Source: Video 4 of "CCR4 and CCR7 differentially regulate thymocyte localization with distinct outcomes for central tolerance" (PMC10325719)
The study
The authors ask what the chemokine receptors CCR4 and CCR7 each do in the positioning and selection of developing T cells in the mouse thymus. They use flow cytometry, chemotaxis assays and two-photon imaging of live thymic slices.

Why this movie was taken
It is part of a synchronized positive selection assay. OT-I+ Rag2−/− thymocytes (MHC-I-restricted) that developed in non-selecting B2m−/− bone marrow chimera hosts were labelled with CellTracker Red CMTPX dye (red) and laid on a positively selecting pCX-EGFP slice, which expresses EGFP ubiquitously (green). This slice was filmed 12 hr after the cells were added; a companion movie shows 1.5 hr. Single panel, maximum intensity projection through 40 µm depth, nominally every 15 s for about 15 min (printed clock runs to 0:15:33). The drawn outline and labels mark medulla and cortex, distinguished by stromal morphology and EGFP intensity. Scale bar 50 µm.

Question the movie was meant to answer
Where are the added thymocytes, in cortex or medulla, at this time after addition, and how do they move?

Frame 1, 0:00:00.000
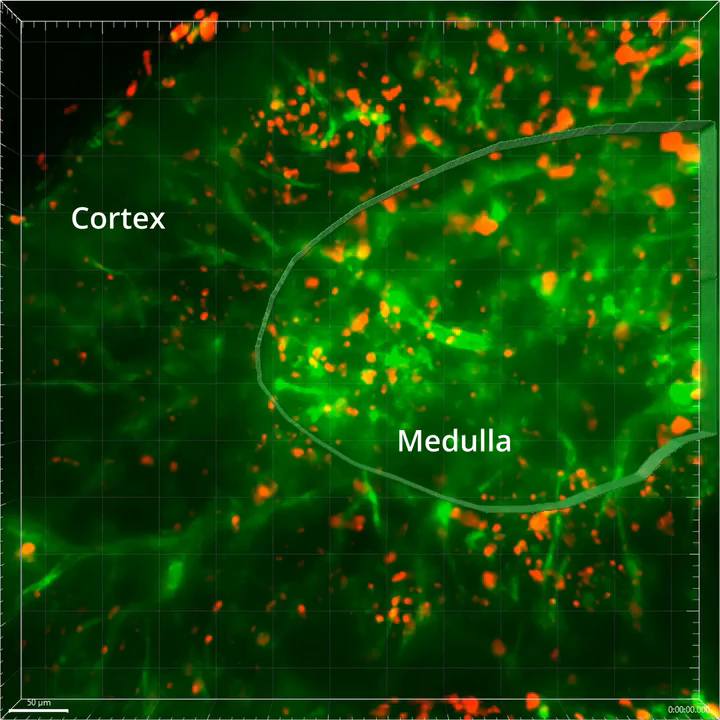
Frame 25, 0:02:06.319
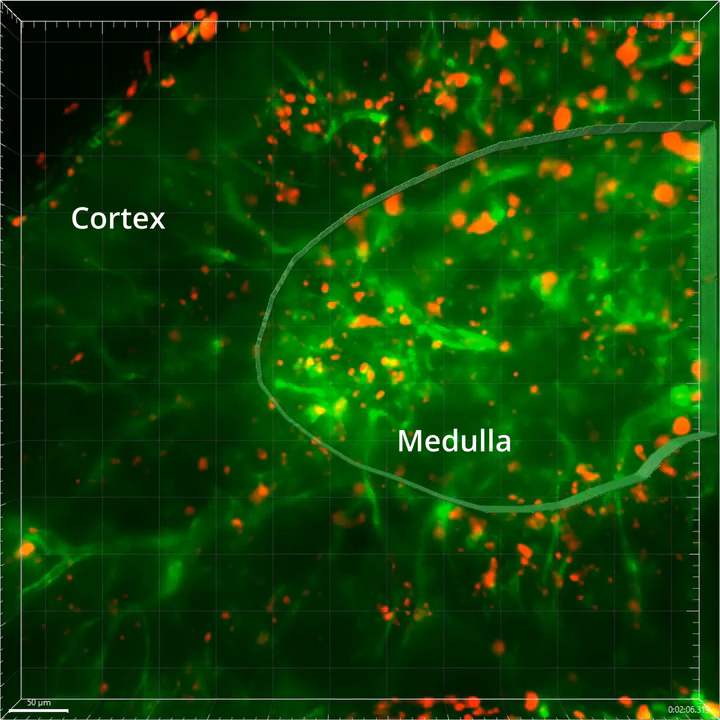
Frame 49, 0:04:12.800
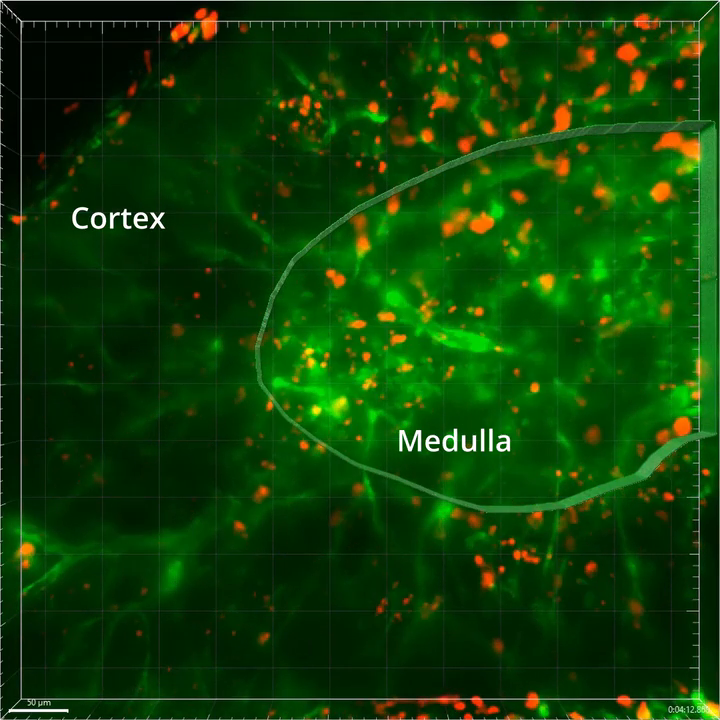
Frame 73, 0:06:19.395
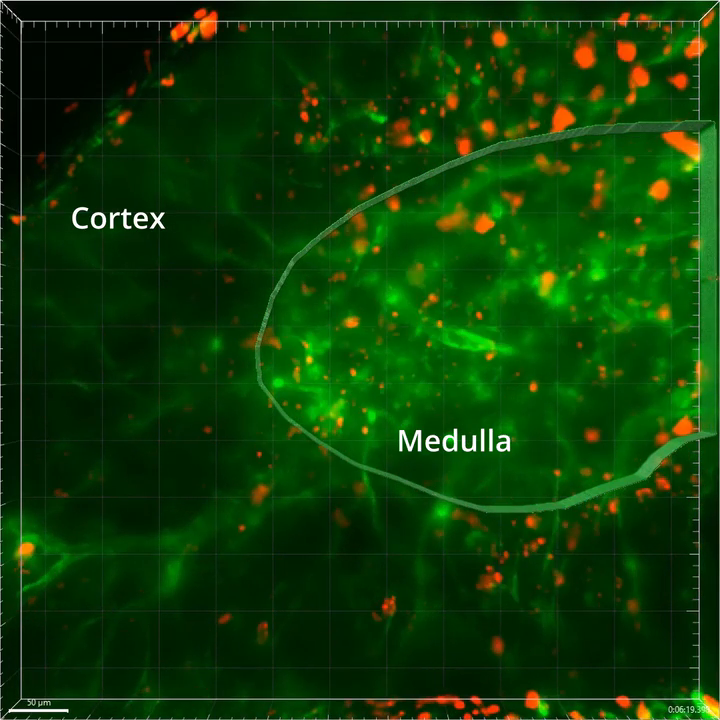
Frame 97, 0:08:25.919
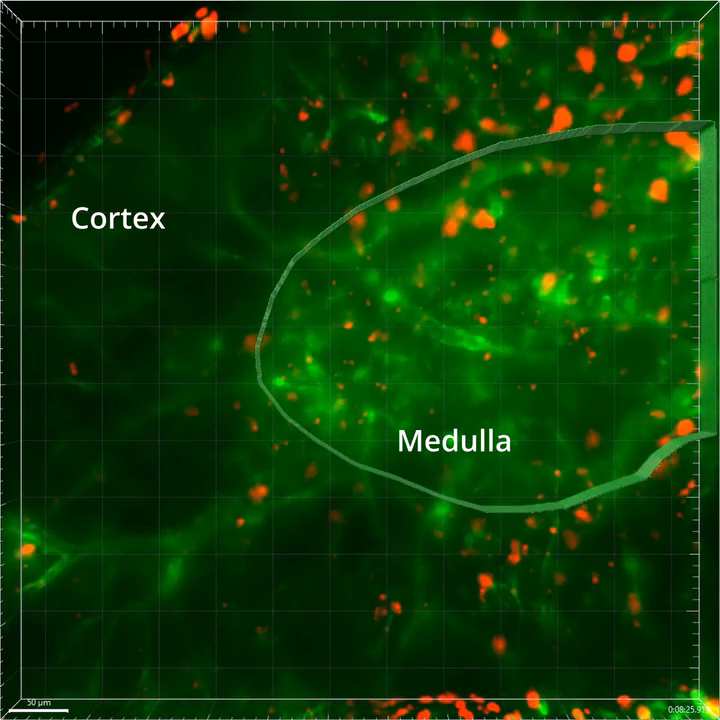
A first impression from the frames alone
Small thymocyte-sized cells disappear while large dye-filled bodies persist, and some brighten. Seen: the crowded small cells at the blunt end of the medulla and around the branched cortical EGFP cell dwindle to a few. Large bodies on both sides of the upper border stay bright. At least one just outside that border goes from a dim patch early on to a compact bright body from about frame 92. Edge cells do not fade together: the clump on the upper slice edge stays bright, the row along the lower edge looks as full or fuller late, and the row on the left edge dims. Uniform dye bleaching therefore explains this poorly. Inference: either the slice tilts or drifts in depth, or small cells die and their dye ends up in phagocytes. Efferocytosis of thymocytes is established in other work but is not resolved here. If real, labelled-cell density at 12 hours would mix live thymocytes with cleared ones and bias cortex-to-medulla ratios.

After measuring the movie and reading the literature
Labelled cells fade along with surrounding thymus tissue
In a 15-minute film of labelled immature T cells in a mouse thymus slice, most small cells fade from view, but the green host tissue usually fades in the same places, so the loss is more likely an imaging effect (lost focus, bleaching or both) than cells being eaten, though the cause was not tested directly.

The cause of this fading could not be tested directly: there are no raw stacks, death reporter or phagocyte marker, and the one available test of depth drift came out against a large rigid drift.

What is seen is real. Over 15 minutes the small red thymocytes of this 12-hour slice fall about threefold, from 156 to 49 in the medulla and 331 to 94 in the cortex. All 8 of the largest red objects keep signal in place, and a few bodies brighten. The contrast with size is partly one of location: small objects persist 38% in the upper right and 3% on the left. Within each region, though, larger ones do better. Many large bodies are clipped at full display brightness, and segmented large bodies overall drop from 36 to 22.

The most telling evidence is the green host tissue. With red pixels masked, EGFP fell by over 20% in 57 of the 72 tiles that lost most of their small-cell red, against 18 of 41 other tiles. Video 2 shows the same link, 96 of 97 against 32 of 41. Thymocyte death should not dim stroma. Small-object loss also appears weakly in video 7, and not in the two 1.5-hour films, where green is steadier.

The fit is incomplete. Fifteen high-loss tiles lack that green loss; red falls further than green; fine green texture falls in most low-loss tiles too. A bleach correction leaves a clear loss, and bleaching cannot brighten bodies. Landmarks show no perspective rescaling (-0.28 +/- 0.37 px), which speaks against large drift but not against a shift under one 5 um step. Vanishing objects looked sharper at the start, but this weakened to p=0.047 and 0.08 by location, with unequal sizes, so loss of a shallow layer is only a suggestion. I put shared signal loss as the main cause at about 70%, without separating focus, settling and bleaching.

Efferocytosis in thymic slices is established. Puncta cluster near bodies here, so some clearance may occur, but no engulfment was resolved.

The paper does not report the fading. It counts cells from 'random frames', so absolute medullary numbers in this film depend on the frame, by about threefold with my 2D detector. The medulla-to-cortex count ratio stayed at 0.47-0.67 without a lasting trend, so the proposed ratio bias is not shown. This is a technical caution about this film and video 2; it does not overturn the paper.

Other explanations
1. Rapid death and phagocyte uptake causing most of the loss: about 7%. For: puncta cluster around bodies, a motile body brightens, red falls more than green. Against: shared EGFP loss in 57 of 72 tiles; summed red falls 42% and is not conserved in visible bodies (saturation hides some); large bodies also fade in video 2. Engulfment events resolved: 0.
2. Movement of small cells out of the slab or field as main cause: about 10%. For: cells move, median 5.5 um/min; red falls more than green. Against: does not explain EGFP loss.
3. A mixture in which no single process accounts for most of the loss: about 13%.
Within the 70% class, not separated: uniform bleaching alone is unlikely, since upper right keeps 77% and blunt medulla 14% of red; large rigid drift alone is unlikely, though a patchy loss, a vessel fading at one end and dim bodies becoming bright favour some axial change. Depth-dependent bleaching or local settling are untested.
The brightening of single bodies (focus, migration or dye uptake) is open.

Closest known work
Nearest opened: PMC3660248 (passages): thymic slices, two-photon imaging with SNARF/Hoechst and LysM-GFP phagocytes; thymocyte death and engulfment occur together, asynchronously, with about 70% loss by 12 h. Same: dye-labelled thymocytes in slices. Differs: agonist peptide, death and phagocyte reporters, loss over hours, not 15 min.
PMC6957271 (passages): OT-I on RIPmOVA slices die in contact with or inside phagocytes; agonist antigen and reporter differ.
Abstract openings only: PMC5559509 (motion artefacts in two-photon imaging of neurons); PMC13645347 (thymic macrophages).
Left as new: no biology; only a caution that counts in this film, and similarly video 2, depend on the frame used.

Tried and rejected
Overlapping-tile correlation of 0.72 without red masking: replaced by the masked, non-overlapping test. Sharpness as proof of depth: downgraded after location strata and the area mismatch. Tile phase-correlation for drift is pulled to zero by the static grid; repeated with landmarks, where the video 1 fit failed. First flow attempt crashed. Bleach-rate, local-green and x3 gain corrections lessen but do not remove the count loss. Vessel kymograph (left end 199 to 74, centre 138 to 110) does not show a clear shift; the gain near (540,355) in the ratio map is small and ambiguous. Linking birth/death rates too noisy to use. Centroids at frame 2 in a check include convergence error.

